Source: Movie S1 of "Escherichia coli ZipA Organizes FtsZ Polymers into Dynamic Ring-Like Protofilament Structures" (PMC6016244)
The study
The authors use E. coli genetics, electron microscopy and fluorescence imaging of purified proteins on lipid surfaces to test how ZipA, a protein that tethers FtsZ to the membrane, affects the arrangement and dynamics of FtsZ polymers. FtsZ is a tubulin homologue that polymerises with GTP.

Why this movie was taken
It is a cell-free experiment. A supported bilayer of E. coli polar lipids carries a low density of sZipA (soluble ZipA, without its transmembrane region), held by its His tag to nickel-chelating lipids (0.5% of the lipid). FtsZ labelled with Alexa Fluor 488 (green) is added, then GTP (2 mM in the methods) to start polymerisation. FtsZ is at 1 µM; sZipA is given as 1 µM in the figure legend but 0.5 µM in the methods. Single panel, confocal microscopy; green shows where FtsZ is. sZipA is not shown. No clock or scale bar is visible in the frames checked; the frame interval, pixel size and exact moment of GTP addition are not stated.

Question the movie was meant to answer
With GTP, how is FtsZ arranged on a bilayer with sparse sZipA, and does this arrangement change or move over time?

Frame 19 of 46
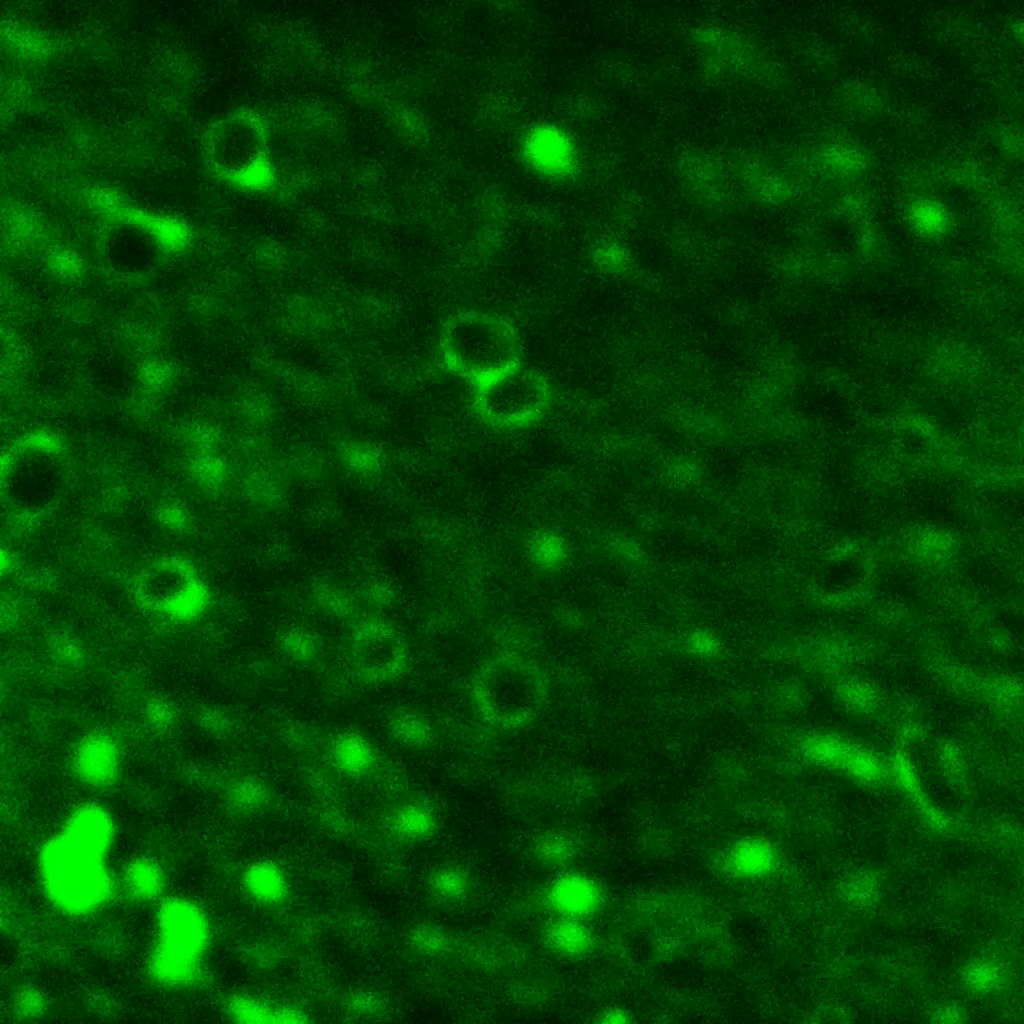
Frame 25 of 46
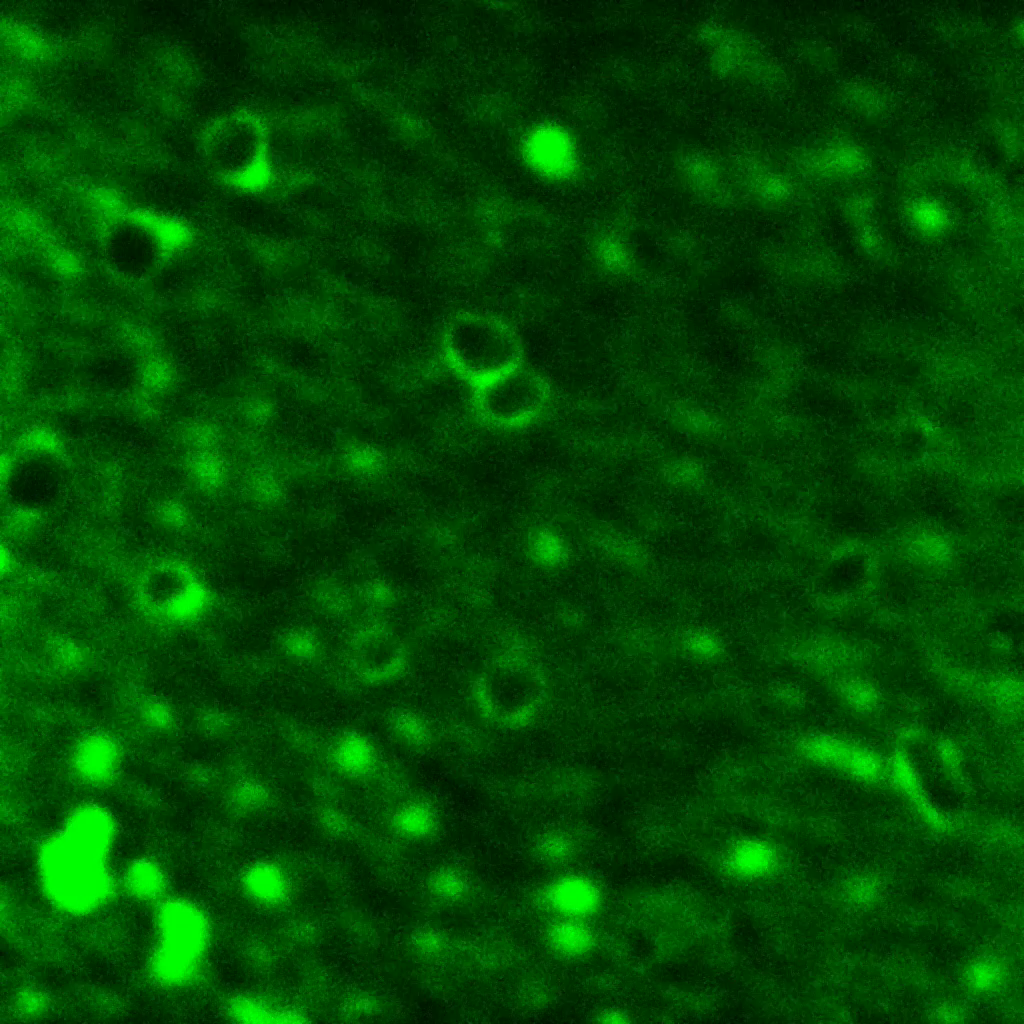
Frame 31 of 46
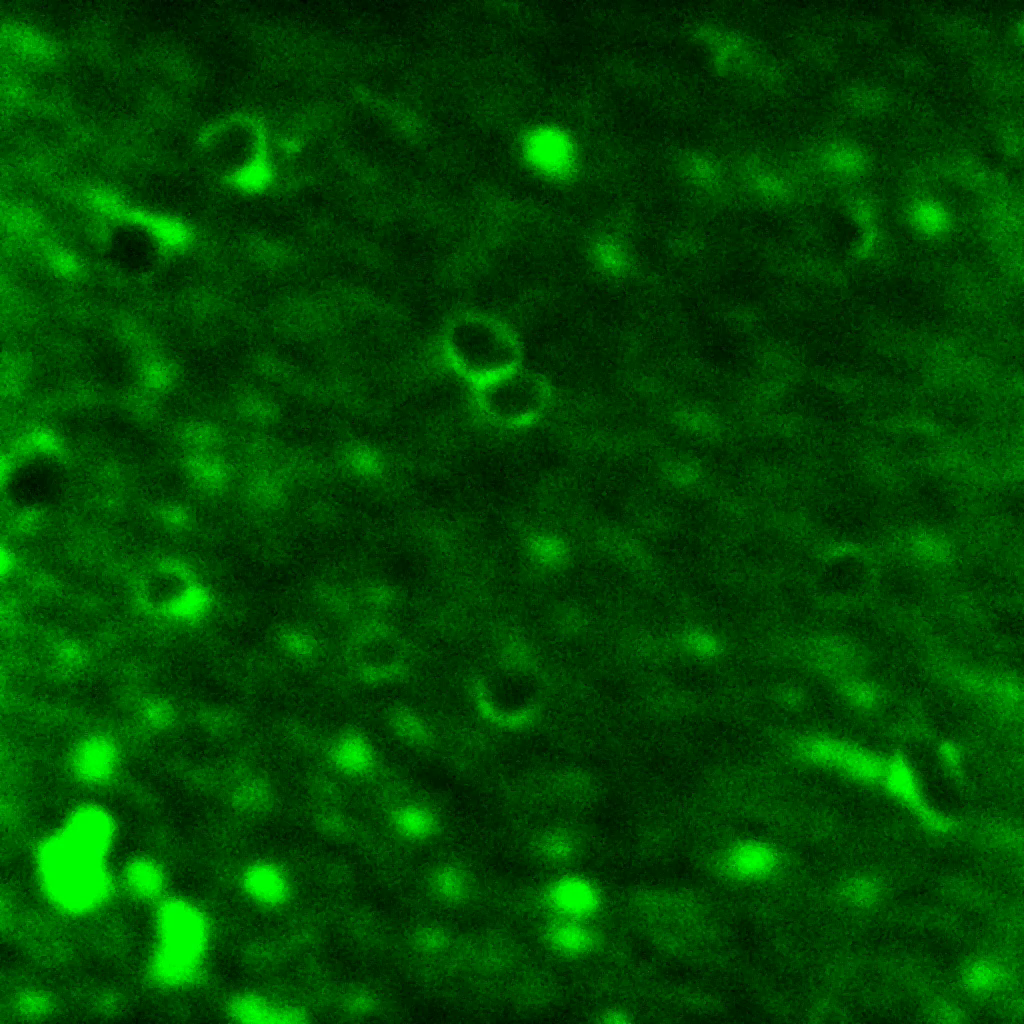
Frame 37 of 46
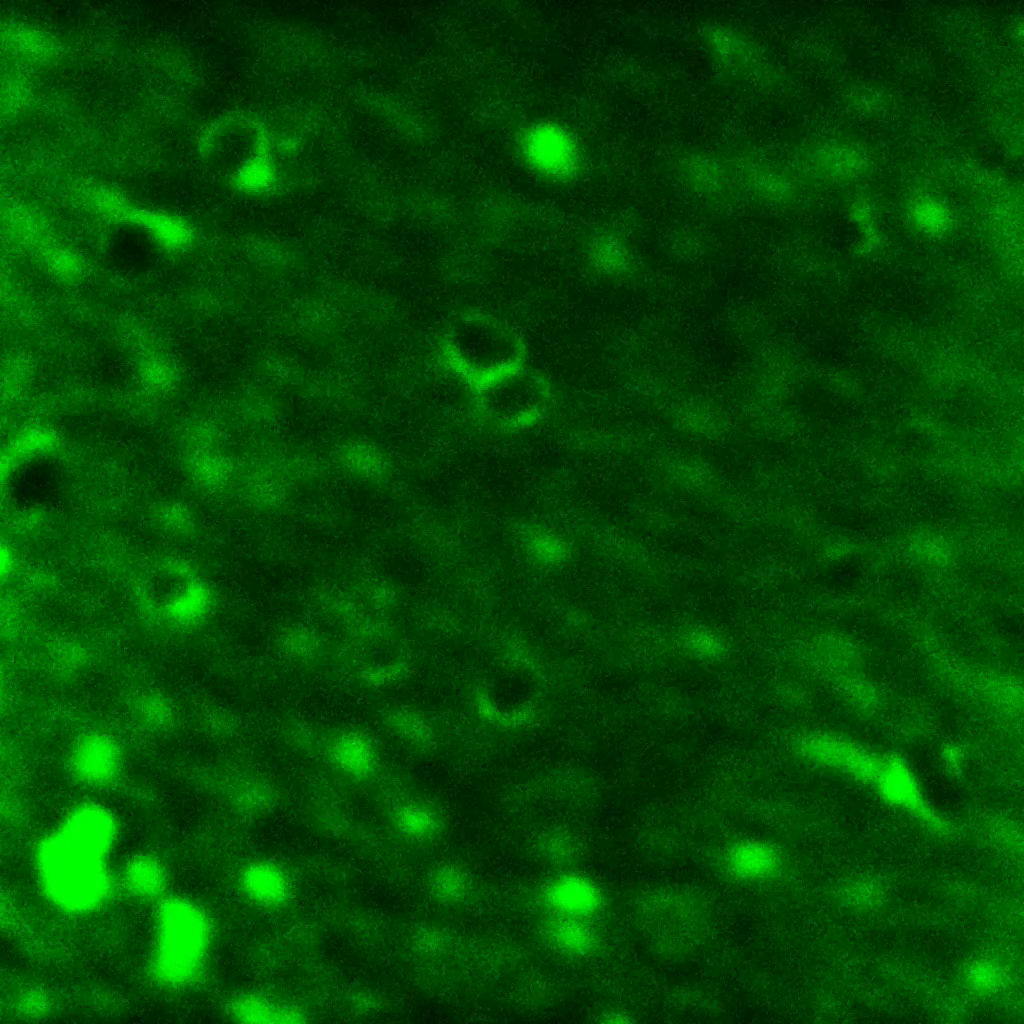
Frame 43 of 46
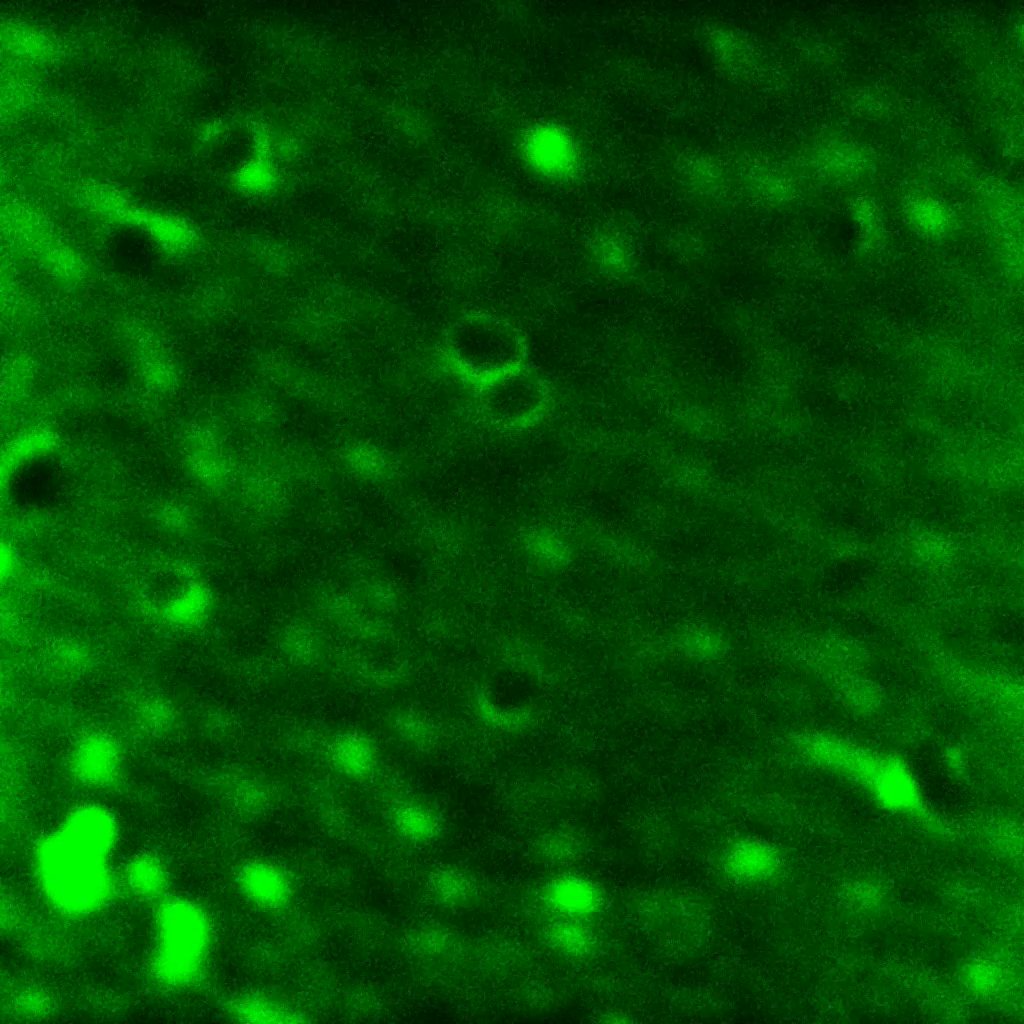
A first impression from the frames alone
Rod and ring merge into a bent strand with a growing FtsZ node while the far rim fades. Seen: the gap between rod and ring fills from about frame 19, a bright triangular node forms at the contact by about frame 31, and the far side shrinks to a short fragment beside a dark core. Inference: FtsZ gathers where two coated structures meet, either by lateral filament association or because a vesicle flattens, tilts or adheres to its neighbour. It is the largest local reorganisation in the movie. The dark core left beside the node favours a membrane contribution.

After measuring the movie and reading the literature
FtsZ piles up between one ring and rod
In one spot of a cell-free film, green FtsZ signal nearly tripled where a hollow ring faced a neighbouring rod, but the fading of the ring's far side also happened in every other ring measured, and slow focus drift cannot be excluded.

What cannot be tested comes first: the movie has no lipid channel, no z-stack and no photobleaching, so membrane identity, focus and molecular transfer are open. A test of the reader's redistribution idea came out against it.

The event itself is real in the pixels. A rod and an elongated ring start apart; the rod-facing wall thickens from frames 13-16, the gap is bridged near frame 19, and a triangular mass stands there by frames 29-31. Gap signal rises 3.8-fold, and the patch rises 2.7-3.0-fold when a typical bright object gains 1.2-fold and no other of 35 exceeds 1.87. The node's area above a fixed contrast grows steadily while the rod's does not after frame 21.

The fading far wall is real in contrast but not special. Free walls lose contrast in 9 of 9 rings measured, including 3 of 3 rings with no contact. In the target, raw far-wall brightness barely changes; the background doubles beneath it. Total signal also rises 54% by frame 31. So 'FtsZ moved from the far rim to the node' is not supported; local recruitment or growth fits better.

Is contact the cause? Three of five contacts in this movie gained signal: the target and pre-existing contacts A and B. The C/D pair and E declined. In the GMPcPP movie 0 of 2 pairs gained clearly. One lone ring, G, became one-sided without a partner. Contact is at most a tendency, and only one new bridge was seen forming.

The rings are probably leftover vesicles, not the paper's vortices: present at frame 1, with cores that stay dark as the surroundings brighten, 10 of 10 by the end. Fusion of vesicles was used to make the bilayer. This is inference.

Axial drift is the main rival, about 30%. Texture weakens, three rings widen, the node edge itself blurs, and all rings fade. The stable edge beside B and differently directed arcs speak against a simple shift.

The source paper uses the movie for swirling vortices; the passages read and Figs 5, 6, S3, S4 and S5 do not report this event. The nearest opened paper finds FtsZ bundles at the interface of two liposomes, with FtsA and ZapA, and FtsZ binds ZipA-coated beads beyond a monolayer. What remains new is one time course with sZipA, n = 1. It is a genuine but single, focus-limited event of low interest.

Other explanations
1. Slow axial drift or tilt bringing an existing mass into view (about 30%). For: free-wall fading in 9 of 9 rings; mid-frequency texture falls from 933 to 741; apparent radii rise in B 30 to 37, F 20 to 24, G 30 to 33 px; the target's own node edge blurs from 6.7 to 11.6 px and the C-D edge from 8.1 to 11.2; unrelated blobs broaden; brightness steps near frames 19 and 45. Against: B edge width stable (12.3 to 11.1 px), residual arcs point different ways, and a median object changes only 1.2-fold. Not excluded.
2. Vesicle flattening or adhesion to the rod (about 10%). For: node-side edge moved about 4 px toward the rod. Against: confounded by node growth and saturation.
3. Lateral filament association with no vesicle (about 8%). For: strand-like shape. Against: excluded core; the paper sees mostly single protofilaments.
4. Far-wall to node redistribution (<5% as main cause). Against: total signal rises to frame 31, and far walls fade equally in lone rings. Late total falls 723 to 629 while node rises, but this is confounded.
5. Display gain or saturation alone (<3%). Against: rod 1.28-fold, node 2.7-3.0-fold.

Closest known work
PMC7527988 (passages opened) is nearest: with cell-free expressed FtsA and ZapA, FtsZ bundles predominantly localise at the interface of two liposomes. Same: enrichment at a membrane-membrane interface. The same paper also assembles sZipA-FtsZ on flat bilayers, where crowder or ZapA was needed for bundles at or below 3 µM FtsZ; this argues somewhat against spontaneous bundling here. Differs: in the liposome case FtsA/ZapA, protein inside. Left as new: a time course of gain at a newly bridged gap with sZipA alone, n = 1.
PMC5651908 (passages opened): FtsZ binds ZipA-coated beads beyond monolayer capacity. Same: thick deposits plausible. Differs: sedimentation, no contacts.
PMC8175707 (passages opened): FtsZ-YFP-mts outside giant vesicles forms rings and deforms membrane. Differs: no contact accumulation in the passages read.
PMC5979038 (passages opened): density-dependent change from rings to bundles on flat bilayers. Differs: no vesicle contact.
PMC6917738 (not opened, abstract opening only): ZapA-crosslinked FtsZ networks.

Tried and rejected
Redistribution from far wall to node: lone rings fade at least as much. Contact always grows: 3 of 5 in S1, 0 of 2 in S2. Lateral drift (<0.5 px). Display gain alone. Field-wide tilt giving one arc direction (directions differ). Automatic bright-side versus neighbour direction test: partly circular for A-F, and missed the target by 80 degrees, so not used. Ring I: sector rose 61 to 110, but it sits at the image edge with no clear neighbour, so not counted as a contact. Earlier opposite-sector values for A and D (42 to 44, 64 to 60) did not show clear fading; the wider free-half measure in a check did (A 47 to 31, D 52 to 39), so those two depend on the method. Frame 31 has a jump in fine texture (0.118 to 0.192), so its sharpness is not relied on. Contact directions in a check were set by eye.

